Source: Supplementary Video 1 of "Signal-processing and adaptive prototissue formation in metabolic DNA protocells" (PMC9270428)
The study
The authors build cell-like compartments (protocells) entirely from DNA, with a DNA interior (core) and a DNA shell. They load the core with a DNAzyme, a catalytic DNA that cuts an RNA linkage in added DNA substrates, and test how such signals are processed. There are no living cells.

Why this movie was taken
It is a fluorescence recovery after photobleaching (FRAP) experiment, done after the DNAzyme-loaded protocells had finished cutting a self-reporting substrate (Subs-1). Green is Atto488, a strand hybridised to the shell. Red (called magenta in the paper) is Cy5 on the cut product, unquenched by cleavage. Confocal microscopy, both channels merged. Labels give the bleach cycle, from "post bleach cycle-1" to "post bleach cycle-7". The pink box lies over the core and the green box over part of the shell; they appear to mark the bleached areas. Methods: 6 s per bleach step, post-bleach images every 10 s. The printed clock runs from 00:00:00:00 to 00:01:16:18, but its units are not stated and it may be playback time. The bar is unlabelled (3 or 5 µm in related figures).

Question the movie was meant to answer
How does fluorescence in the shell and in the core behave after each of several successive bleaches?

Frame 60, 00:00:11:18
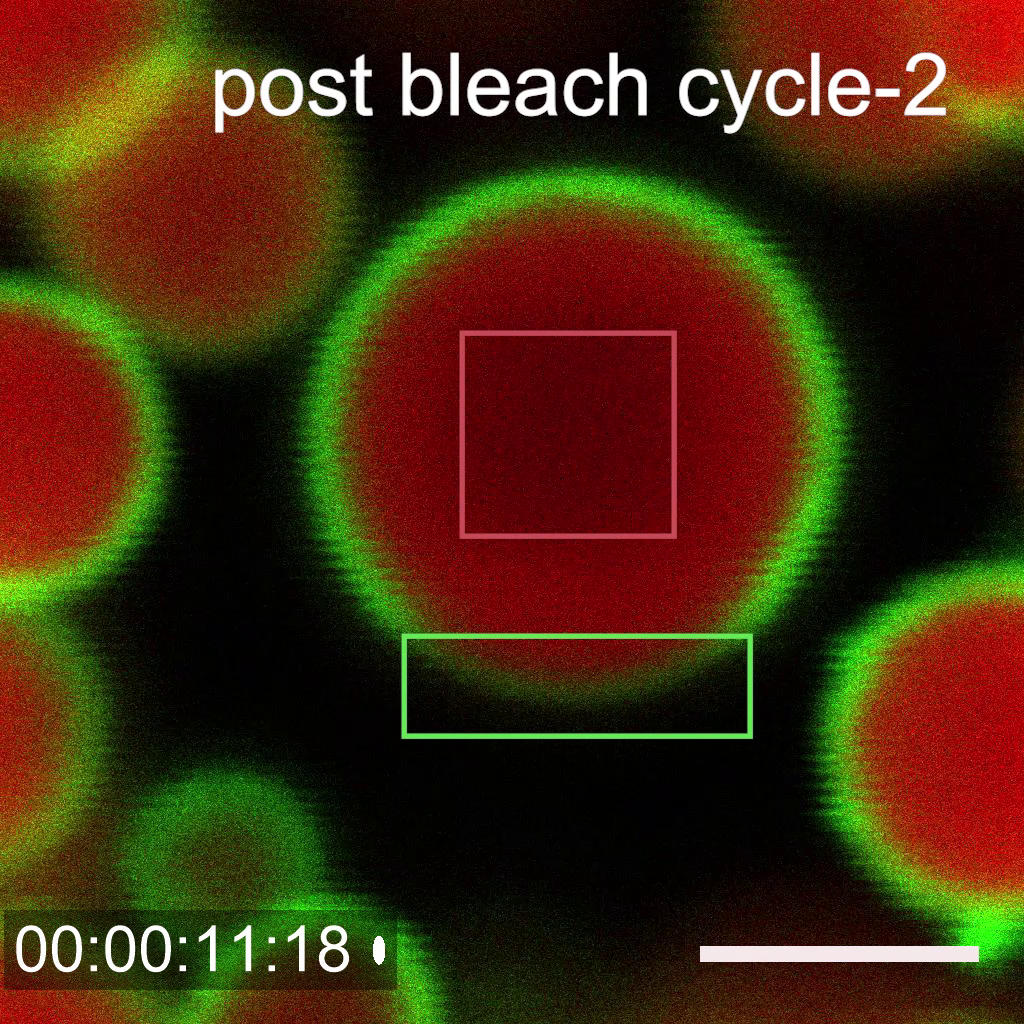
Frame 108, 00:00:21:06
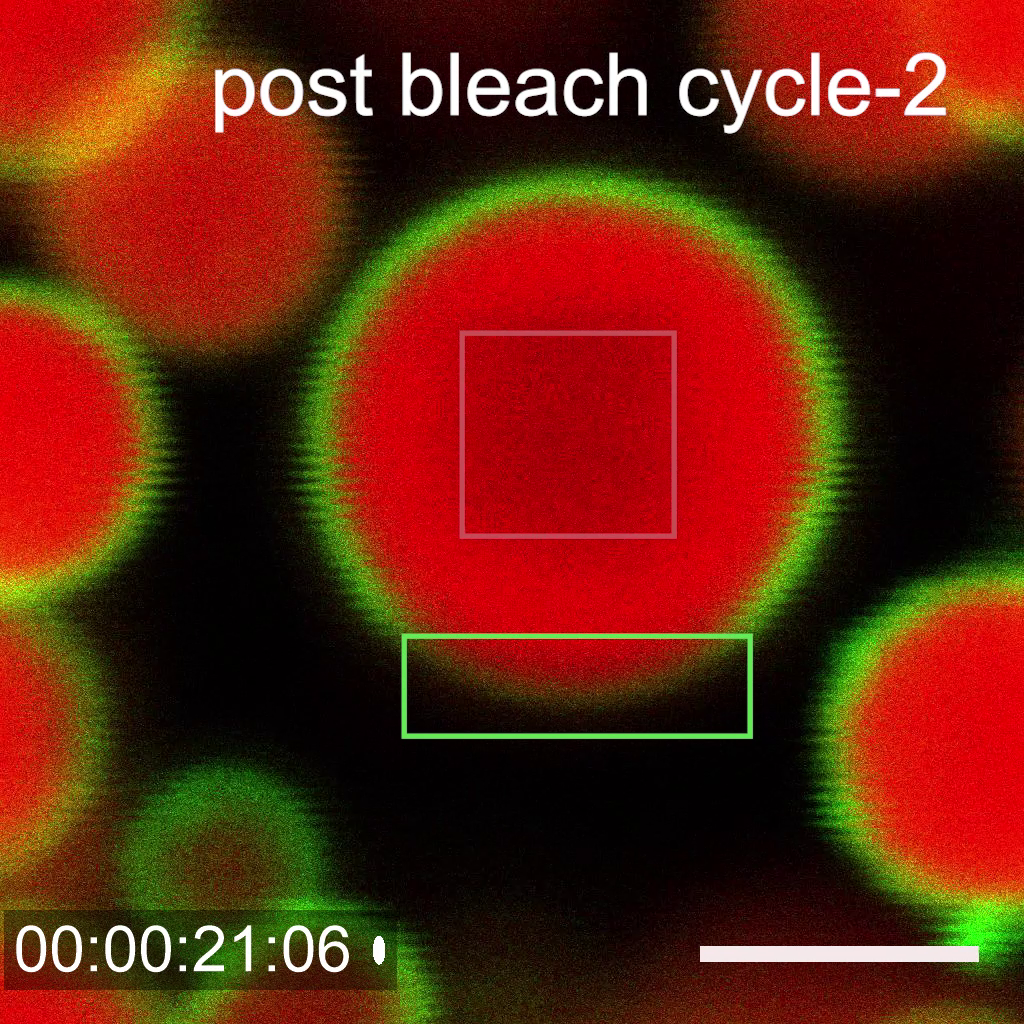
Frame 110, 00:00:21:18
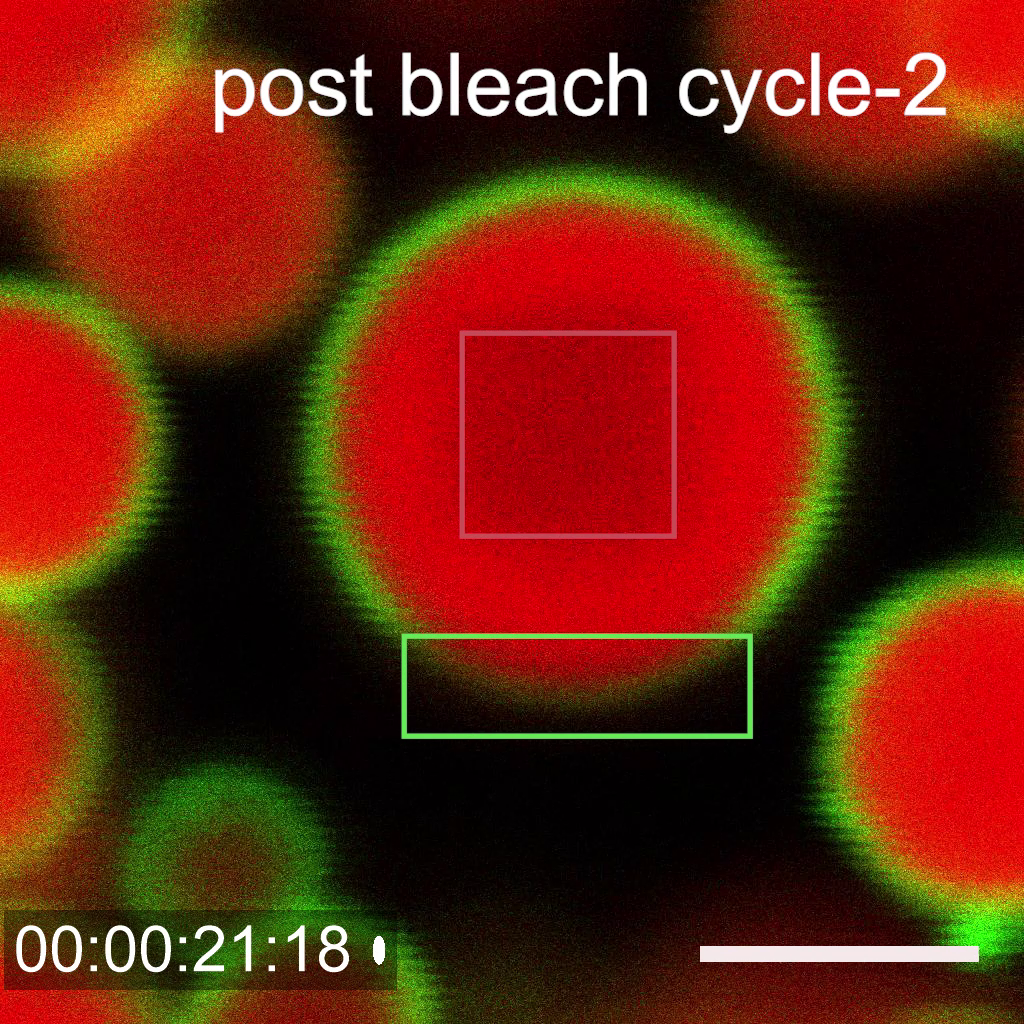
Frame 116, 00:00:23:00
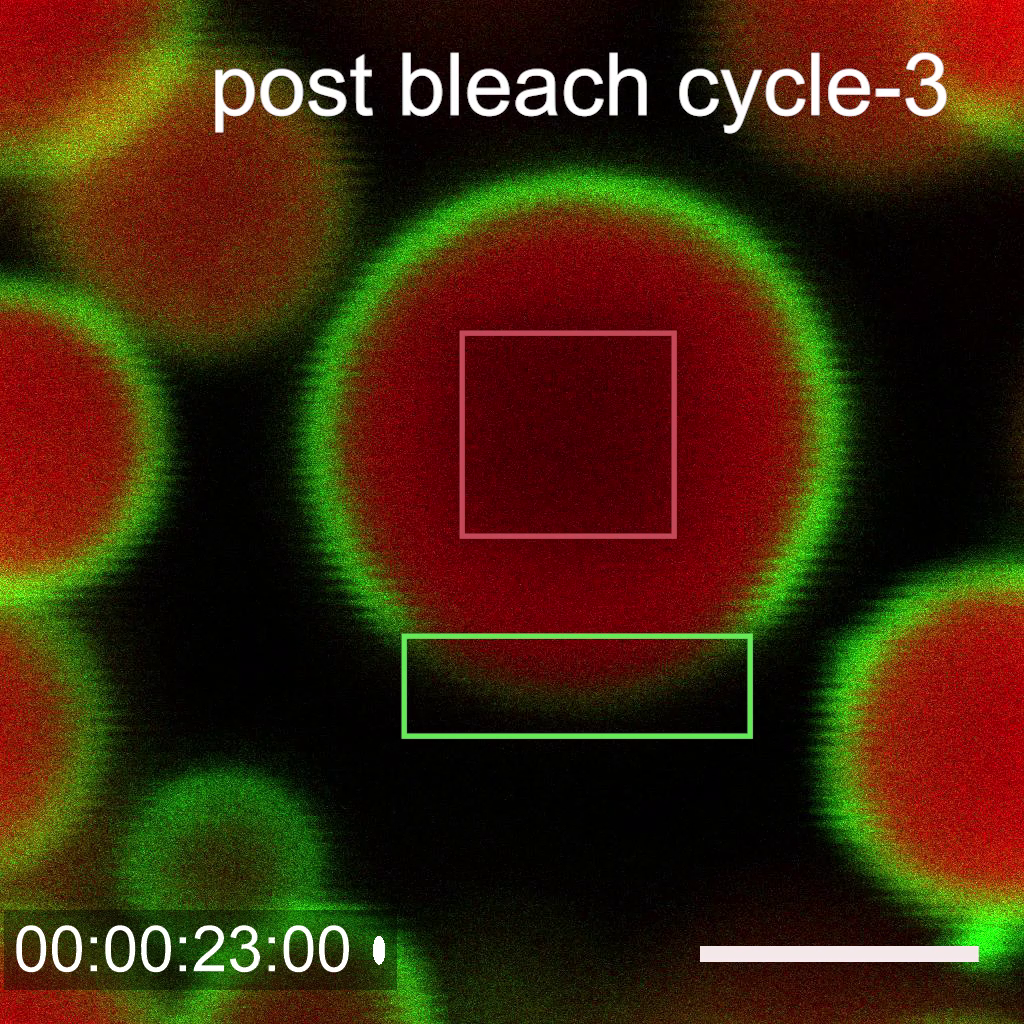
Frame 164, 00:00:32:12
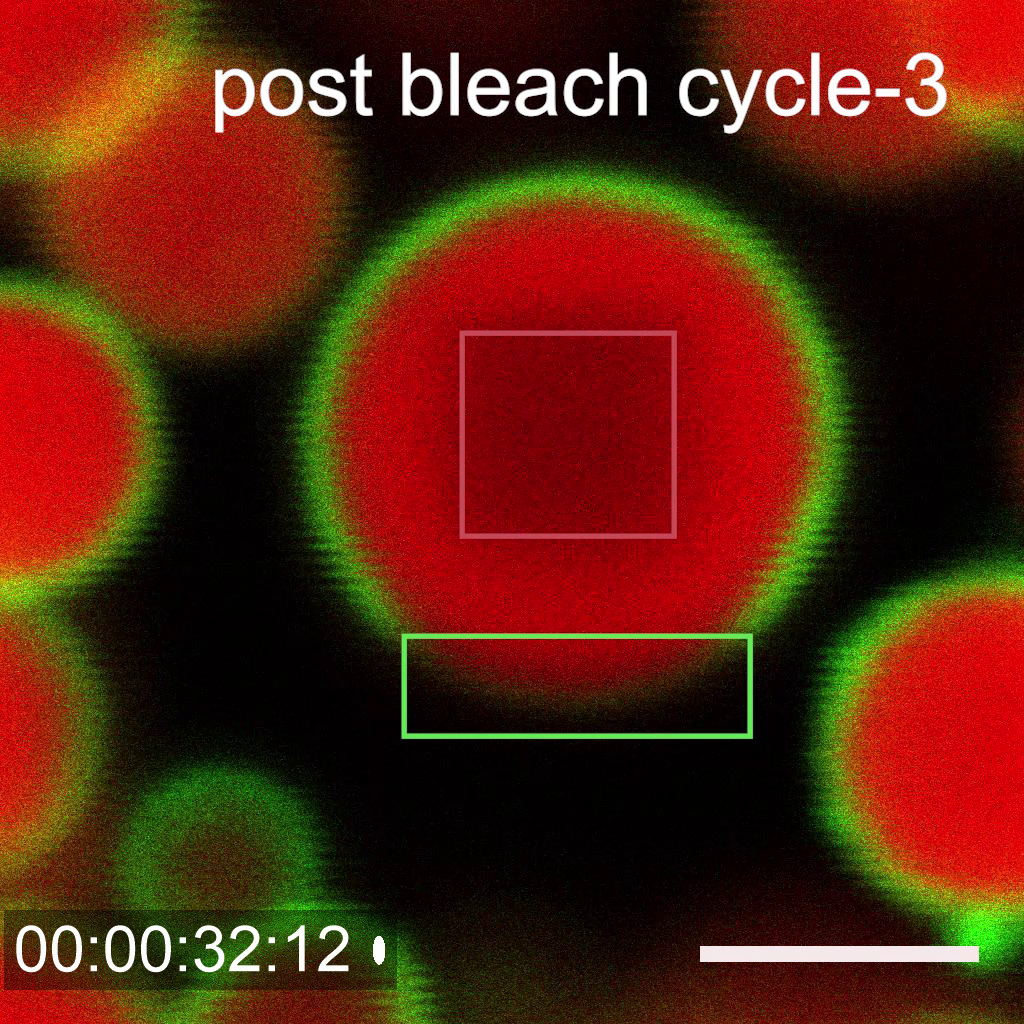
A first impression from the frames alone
Protocells outside the boxes lose Cy5 signal at once, then regain it slowly on the target's schedule, with loss graded by distance. Seen: the first images after each bleach show dimmer Cy5 in unboxed neighbours, most in those nearest the target, and they brighten in step with the boxed centre. The loss is complete within the short bleach step, whereas half-recovery takes about four images. Product exchange through the medium should not be that lopsided, and the medium stays almost dark. Established: cyanine dyes can enter long-lived reversible dark states. Inference: spread or scattered light drives Cy5 into such a state, so much of the core's recovery is photophysical rather than movement of product. It remains unexplained how a confined scan reaches in-plane protocells so strongly; a photogenerated diffusible quencher is another option.

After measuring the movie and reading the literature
Untouched neighbours dim and recover with bleached protocell
In one movie, each time a single DNA protocell was bleached, all six measured neighbours lost red signal at once and regained most of it within seconds, so at least part of the recovery the paper reads as product diffusion may come from the dye or the microscope; which of these is untested.

No test of the cause could be run: there is no fixed-dye protocell, no bleach of empty medium, no isolated protocell and no laser or detector record. What follows separates the pattern, which is seen, from the reason, which is not.

Seen: the paper bleaches one DNA protocell seven times and reads the return of red Cy5 signal in its core as rapid product diffusion. At each of the six bleaches with a pre-bleach frame, all six measured neighbours also drop between consecutive images (36 of 36), and more than half of the drop returns in 35 of 36. They fall to 0.30-0.56 of their previous display value, against 0.11-0.16 in the box. Green shells do not dim and nothing shifts, so focus and drift are excluded. The display is gamma-stretched; true losses are milder.

The reader's distance grading holds only in part. Near sides of neighbours lose more in 27 of 30 tests, but across the six neighbours distance does not order the loss (Spearman 0.37, p = 0.47). The shared schedule is also only approximate: median half-times run from 0.7 to 1.0 s, and after gamma inversion the target recovers faster than its left and right neighbours.

Product cannot leave and re-enter neighbours this fast; release takes tens of minutes. Hence some red recovery is not transport between protocells. The likeliest source is a reversible dark state of Cy5 reached by stray bleaching light (about 55%): loss per bleach stays constant while the target fades, and a recovering part remains after dividing by a far neighbour. A red laser or detector transient, alone or with real diffusion, is the main rival (about 30%), because even the far corner halves.

For the target itself I now claim less than before. The unboxed core starts dark and brightens with the box, and a dark square persists for 8 s, which argues against simple in-plane diffusion. But in 144 diffusion-only cases, 6 came near the pattern, using a thin bleach with a wide halo. Out-of-plane diffusion plus a bound fraction is therefore disfavoured, not excluded. The paper's diffusion claim is weakened, not refuted; its catalysis and slow-release results are untouched.

The paper notes loss only in the medium, blaming leaked product; Supplementary Fig 6 shows dim neighbours without comment. Dark-state return that mimics mobility is documented for GFP in FRAP, and Cy5 is a known reversible switch. If the reading is right, this is a new case of a known artefact, counted in six neighbours of one field.

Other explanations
1. Instrument transient in the red channel (laser output or detector after the full-power step), with or without true diffusion in the target: about 30%. For: every neighbour falls, even the corner to about 0.5, red only, constant per bleach. Against as the sole cause: drop is uneven (0.11-0.56), near sides lose more, and division by a far neighbour leaves a recovering part (box 0.26 to 0.81, upper-left 0.68 to 0.97, cycle 3). A mixture fits and cannot be excluded.
2. Product diffusion inside the bleached core, from above and below the plane. My first simulation was too narrow. A scan of 144 diffusion-only cases (bleach time, depth, halo, mobility) found 6 with outer core at or below 0.60 and closed-core total at or above 0.80; best 0.49 with 0.86. All needed a bleach thin in depth (0.7 um) yet spread 2 um sideways, and fell short of about 0.89-0.93 recovered in the unboxed core after gamma inversion (my estimate from 0.81-0.86). So target transport is disfavoured, not excluded; a mobile plus a bound fraction could also leave the square. As sole cause of target and neighbour behaviour: about 6%; as a part of target recovery: quite possible.
3. Product exchange between protocells through the medium: under 2% (release half-time roughly 20 min from Supp Fig 7).
4. Diffusible photoproduct or oxygen loss: about 6%, untested.
5. Focus jump, drift, whole-image scaling: excluded by green.
6. Display contrast: changes size and half-times, cannot create the drops.

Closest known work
Nearest, opened: PMC4169462. Same: reversible dark state after the bleach mimics high mobility, especially for slow molecules. Different: GFP in cell nuclei; the passages read do not describe separate objects dimming. What is left as new: the pattern in six neighbours of one Cy5 DNA-protocell field; not a new mechanism.
PMC9884076 (opened in part): Cy5/AF647 reversible light-driven and thermal switching with thiols; single-molecule imaging.
Abstract only: PMC10788918, PMC9916991 (Cy5 dark states and isomers); PMC3557157 (fluorescence loss outside a bleach area, read as transport); PMC8905490 (labelled DNA dynamics in coacervates).

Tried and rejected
Focus, drift and whole-image scaling rejected. Uniform gain change as sole cause rejected, as a part not rejected. Between-protocell distance order: tested, not supported. First diffusion simulation claimed too much; the 144-case scan leaves 6 borderline cases; it uses a coarse 0.38-um grid, a simplified bleach shape and only the total as the recovery ceiling. Gamma inversion: milder losses and a target faster than left/right. Rank-one share 97-99%, with a second component up to 2.4%. Scan spill along box rows: left neighbour does not lose more than upper-left. Medium half-times (0.71-2.83 s) are too noisy to use.

